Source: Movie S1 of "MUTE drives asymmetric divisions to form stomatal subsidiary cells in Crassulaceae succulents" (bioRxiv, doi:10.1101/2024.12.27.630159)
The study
The authors use the leaf succulent Kalanchoë laxiflora to ask how its stomatal complexes develop. A mature complex has two guard cells (GCs) surrounded by three subsidiary cells (SCs) of unequal size.

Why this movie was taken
It is part of the basic description of development, without mutation of the genes studied. A young leaf still attached to a living plant expresses the plasma membrane marker 35Sp:mCherry-AtPIP1;4 (shown in grey/white, outlining cells). The same area was found again by a lanolin mark and imaged by confocal microscopy with a 10X water-dipping lens; Z-stacks were turned into 3D views and flattened. Single panel, 10 frames, clock in days (0d to 9d). Scale bar length is not stated for the movie (20 µm in the related figure). Shading and numbers were added by the authors. Figure colour key: lilac, stomatal lineage ground cells; yellow, SCs; green, guard mother cells and GCs; purple, meristemoid1; orange, meristemoid2. The movie's own key is not given.

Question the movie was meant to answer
How does the shaded cell behave over the following days, and how are any daughter cells arranged?

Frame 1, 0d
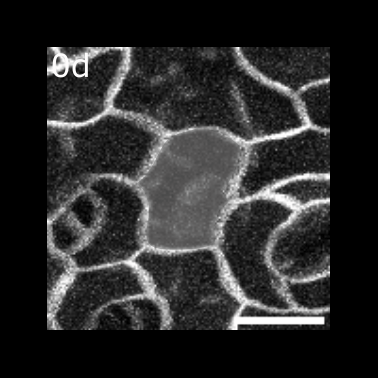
This is the epidermis of a young, still-growing *Kalanchoë* leaf, where the cells that will control gas exchange are being made. In a mature complex, two guard cells open and close a pore while three unequal subsidiary cells surround them, probably exchanging ions and water with them. In Arabidopsis, a protodermal cell enters this lineage by dividing asymmetrically into a small meristemoid and a larger sister. The meristemoid may divide asymmetrically again before becoming a guard mother cell, which splits symmetrically into the guard cell pair. The experiment follows one cell for nine days to learn whether similar divisions build the complex here, and whether the subsidiary cells come from the same precursor as the guard cells.

The shaded cell is still undivided: the PIP1;4 aquaporin marker, which labels plasma membrane, outlines one polygonal cell with no partition across it. Its fate cannot be read from shape alone. Its neighbours are further along, so the tissue develops asynchronously. On one side, a small oval already split by a central partition looks like a young guard cell pair. On the other, curved cells, probably subsidiary cells, wrap a second oval that the field edge cuts off. Its visible part shows no partition but is already larger than the whole divided oval, so it is more likely an older complex whose partition lies out of view than a guard mother cell.

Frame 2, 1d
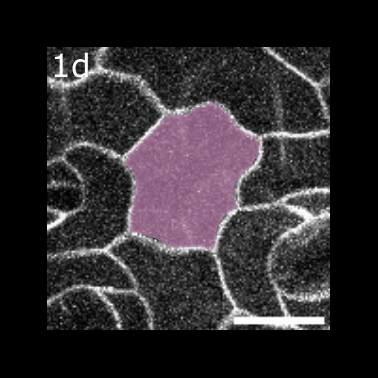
The shaded cell has grown without dividing. Its membrane still forms one closed outline with no partition across it. Its projected area is up by a quarter to a third, although changes in tilt or focus between sessions could account for part of this. The growth is probably turgor stretching a wall that enzymes and expansins are loosening, while synthesis adds new membrane and wall. The outline has also become wavier, so the wall is probably yielding unevenly along its edges.

The authors' overlay now marks this cell as a lineage cell, but the movie's key is not given, and nothing in its membrane outline distinguishes a cell about to divide from an expanding ground cell. Growth fits either: cells commonly enlarge before mitosis, and pavement-type cells enlarge and become lobed.

The large oval neighbour still shows no partition in the part within the field. As its far end lies outside, this does not tell us whether it is a single cell or an already divided guard cell pair.

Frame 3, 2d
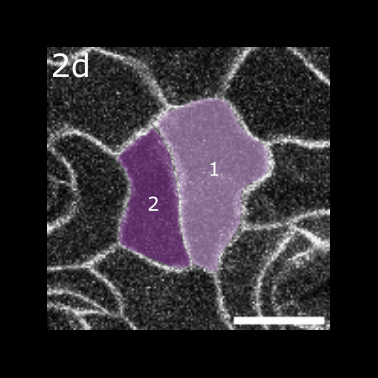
The shaded cell has completed a physically asymmetric division. A new PIP1;4-labelled boundary joins the mother walls at both ends, so mitosis and cytokinesis finished within this day. A phragmoplast would have guided vesicles to build the cell plate, which matured into two membranes with a wall between. The mother's outline also enlarged by about 30%, so growth and division overlapped.

The smaller daughter, cell 2, holds just under two-fifths of the projected area. Its dark shading matches meristemoid1 in the related figure, and cell 1's paler shading matches a stomatal lineage ground cell. This supports an Arabidopsis-like entry division, though membrane signal shows unequal size, not fate. In Arabidopsis, the cortical polarity protein BASL directs nuclear migration before division and helps make daughter fates differ (PMC8512303); a similar mechanism is plausible here. Cell 2 borders the curved neighbour wrapping a small oval complex. Whether it becomes a guard cell precursor depends on its next divisions.

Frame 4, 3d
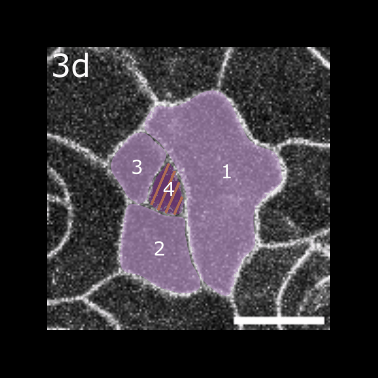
The day-2 meristemoid has kept dividing asymmetrically, and it has enclosed a much smaller precursor among its own relatives. Two new PIP1;4-labelled boundaries split it into cells 2, 3 and 4, so two divisions finished within a day; label 2 now marks only one of the three cells. The 3/4 boundary meets a smoother one running from the outer wall to cell 1. Cell 2 was therefore probably cut off first, and the 3+4 precursor then divided in a turned plane.

Cell 4, roughly a sixth of the trio's area, now touches only cells 1, 2 and 3, which insulates it from unrelated neighbours. This resembles the inward-spiralling amplifying divisions of Arabidopsis, where SPEECHLESS sustains division and polarity is reset each round; similar control is plausible here.

Cells 2 and 3 carry ground-cell shading, so the authors apparently don't count this first ring as subsidiary cells. Cell 4's stripes combine both meristemoid colours, perhaps meaning a transition. Cell 1 enlarged without dividing.

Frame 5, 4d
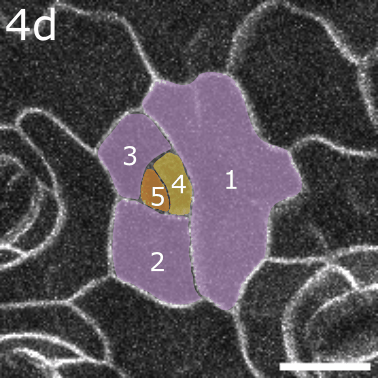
The precursor has divided asymmetrically again, and its larger daughter is what the authors now appear to call the first subsidiary cell. A new curved PIP1;4-labelled boundary splits the striped cell: cell 4 lies along cell 1, while cell 5, about a third of the pair's area, sits against cells 2 and 3. Matched to the related figure's key, cell 4 is a subsidiary cell and cell 5 a meristemoid2, which fits the stripes marking a transition. Membrane signal alone cannot confirm either fate.

This subsidiary cell thus arises inside the lineage that may also form the guard cells. In grasses, by contrast, neighbouring cell files supply them, recruited by mobile MUTE. A regulator switch probably separates these divisions from the earlier ground-cell-producing ones.

The precursor's combined area roughly doubled, outpacing cells 1–3, which enlarged by about a third to a half without dividing. Cell 5 still lacks subsidiary cells toward cells 2 and 3, so further divisions are likely.

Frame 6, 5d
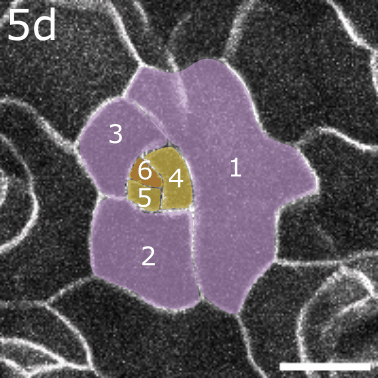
The meristemoid2 has divided asymmetrically again, adding what is apparently a second subsidiary cell from the same lineage. A new PIP1;4-labelled boundary splits yesterday's cell 5. The daughter beside cell 2 keeps label 5 and now carries subsidiary-cell shading, while cell 6, about 40% of the pair's area, carries the meristemoid2 shading. The new partition ends on the curved 4/5 boundary, at a large angle to it, so the division plane turned, as in the earlier ground-cell-producing round. Polarity was probably reset between divisions, though no polarity protein is visible here.

This fulfils the expectation of further division. It may also explain the unequal subsidiary cells: cell 4 was cut from a larger precursor and has had longer to grow, and is now about two and a half times cell 5's area.

Cells 1–3 enlarge without dividing, so division stays confined to the innermost precursor. Cell 6 still touches cell 3 directly, so one more asymmetric division on that side could close the ring.

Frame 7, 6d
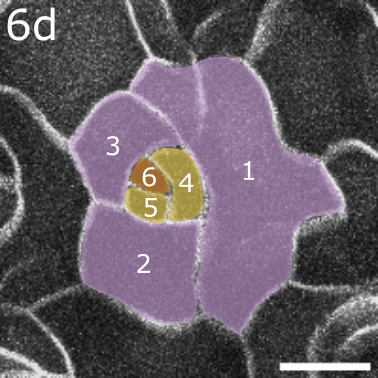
The lineage pauses its divisions this day and grows instead, the first interval since day 1 without a new partition. Cells 1–6 keep the same neighbours and authors' fate shading. The line entering cell 1 was already there yesterday and ends blind, so it is no evidence of division. The inner trio enlarges by roughly a third overall, with cells 5 and 6 growing proportionally most, by about 40–50%. Cell 3, the youngest ground cell, also adds about a third, while cells 1 and 2 add only about 20%, though they remain far larger. Growth thus falls off with cell age and distance from the precursor. The small cells are probably rebuilding volume, cytoplasm and wall after rapid size-reducing divisions; cell 6 may also be passing through G1 and S phase, which a membrane marker cannot show.

Cell 4 is still just over twice cell 5's area. Cell 6 still borders cell 3 directly, leaving the ring open. Its unchanged meristemoid2 shading fits a precursor that has not yet become a guard mother cell, so a third subsidiary-cell division remains possible.

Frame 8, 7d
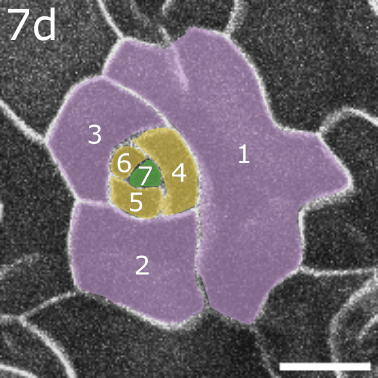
The lineage completes its ring of subsidiary cells with a third asymmetric division, ending yesterday's pause. A new PIP1;4-labelled boundary splits the meristemoid2. Its outer daughter keeps label 6, faces cell 3 and takes subsidiary-cell shading. The inner daughter, cell 7, carries the guard mother cell/guard cell shading. It has no partition, so it is apparently an undivided guard mother cell, touching only cells 4, 5 and 6.

The two daughters are close in size, so their asymmetry lies mainly in position and assigned fate. Subsidiary cells 4, 5 and 6 formed facing cells 1, 2 and 3 in turn, repeating the ground-cell spiral in the same rotational sense. Their sizes follow birth order, supporting age and precursor size as sources of the inequality.

In Arabidopsis, MUTE ends asymmetric division and commits the guard mother cell (PMC10016323). In grasses it is also needed to form subsidiary cells (PMC11449446), so a MUTE-like switch here could act before the subsidiary-cell divisions as well as at this commitment; the membrane marker cannot tell when. A symmetric division of cell 7 should follow.

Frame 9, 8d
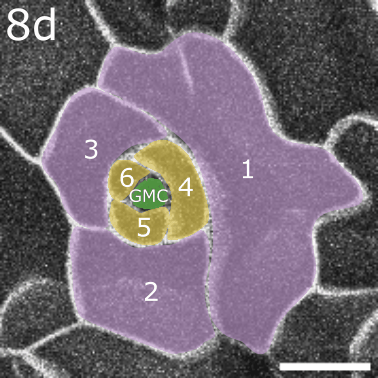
The guard mother cell grows and rounds up without dividing, so the lineage has apparently stopped dividing asymmetrically and is preparing its final division. Cell 7 is now labelled GMC, confirming yesterday's reading. It has changed from a small triangular cell to a broader, nearly round one and gained roughly half in area, though its shading stops short of the membrane, making this approximate. No PIP1;4-labelled partition is visible across it, although the label hides its middle. Turgor is probably pushing its newly built walls outward; it may also be passing through S and G2, which this marker cannot show. In Arabidopsis, MUTE drives cell-cycle genes for the symmetric division, while FAMA and FLP limit it to one (PMC10016323).

Subsidiary cells 4, 5 and 6 keep their size ranking and their closed ring. The whole complex gains about a quarter in area, whereas ground cells 1–3 gain roughly 10–20%, so growth remains proportionally fastest in the guard mother cell at the centre. The predicted symmetric division is still pending.

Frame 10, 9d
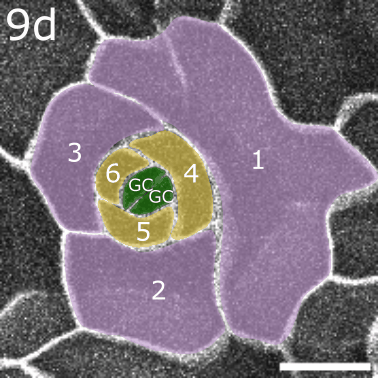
The guard mother cell has divided symmetrically, completing the cell set of the stomatal complex. A PIP1;4-labelled partition, partly hidden by labels, runs from near the 5/6 junction to cell 4, leaving two similar-sized cells marked as guard cells. It lies roughly parallel to the wall that cut off cell 6, so unlike earlier rounds, the division plane apparently did not turn. No pore is visible. In other species it opens later, as the wall between the guard cells locally thickens and separates; turgor-driven movement probably still lies ahead.

The new pair grows fastest, covering 1.7 to 2 times yesterday's guard mother cell area. Division and strong expansion therefore came together. Cell 6, the youngest subsidiary cell, grows most among the surrounding cells, by at least half, and curves around the pair, while ground cells 1–3 add little. The subsidiary cells still rank 4, 5, 6 in size.

One precursor thus made three ground cells, three subsidiary cells and two guard cells through six asymmetric divisions and one symmetric one. In this complex, subsidiary and guard cells share one lineage, with no neighbours recruited. A FAMA-like factor probably now limits further division.

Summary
One young epidermal cell builds a stomatal complex by repeatedly dividing off an outer daughter and retaining an inner precursor. The PIP1;4 membrane marker shows the cell enlarging undivided until 1d, then dividing unequally by 2d. Two more asymmetric divisions by 3d leave a small precursor enclosed by its own relatives, cells 1–3, which the authors shade as ground cells. The precursor then produces apparent subsidiary cells 4, 5 and 6 by 4d, 5d and 7d, turning its division plane each time and pausing to grow at 6d. The remaining guard mother cell rounds up by 8d and divides symmetrically by 9d into two guard cells, which together cover up to twice its area.

The surrounding cells keep enlarging, so the complex is assembled within expanding tissue. In Arabidopsis, SPEECHLESS, MUTE and FAMA control entry, commitment and the final division; related switches probably act here, but the subsidiary-cell rounds have no Arabidopsis counterpart and the movie shows no regulator. No pore is visible yet, so guard and subsidiary cells have not been seen working together.

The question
The shaded cell behaves as a stomatal precursor: it makes six asymmetric divisions and one symmetric division. Three ground cells form an outer spiral, three unequal subsidiary cells form an inner spiral turning the same way, and two guard cells lie at the centre. The movie answers clearly for this cell's behaviour and its daughters' arrangement. The 0d frame shows one undivided cell, 2d the first division, 3d the outer ring, 4d, 5d and 7d the subsidiary cells, and 9d the guard cell pair. It answers fate only partly, because identities rest on position and the authors' shading. An earlier study of this species also derived subsidiary cells from the stomatal lineage (PMC6068134). One lineage cannot show variability, but the authors' second movie gives a comparison: there a ground cell makes only two ground cells before the same three subsidiary cells and guard cell pair.

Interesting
1. The spiral keeps one rotational sense across the switch from ground to subsidiary cells. In the authors' second movie it also continues across the switch, but turns the opposite way. Handedness is therefore apparently not fixed for the tissue, while each lineage keeps its own. The precursor may inherit a polarity or geometric cue; the pattern is clear, the cause is a guess. Score handedness in many complexes, and image a BASL-like polarity reporter live.

2. The guard cell partition lies roughly parallel to the wall that cut off the last subsidiary cell, here and in the second movie, so plane rotation apparently stops at the symmetric division. Loss of polarity resetting could explain this, but so could shape or tension: in Arabidopsis this division follows the guard mother cell's long axis and tensile stress (PMC13342852). The second movie's guard mother cell is elongated along its partition; this one is nearly round. Confidence is moderate, since labels hide part of the wall. Image microtubules and compare planes with shape- and stress-based predictions.

3. Two divisions finish between 2d and 3d, yet growth-only intervals precede the third subsidiary-cell division and the guard mother cell's division. Small precursors may need to regain size before dividing. The second movie weakens this for subsidiary cells, which form on three successive days without a pause, but there too a day passes between the last of them and the guard cell division. In Arabidopsis, falling below a threshold size commits a meristemoid to stomatal fate (PMC10881030), so size may set the number of rounds rather than their timing. Hourly imaging with cell-cycle reporters and volume measurements would separate these.

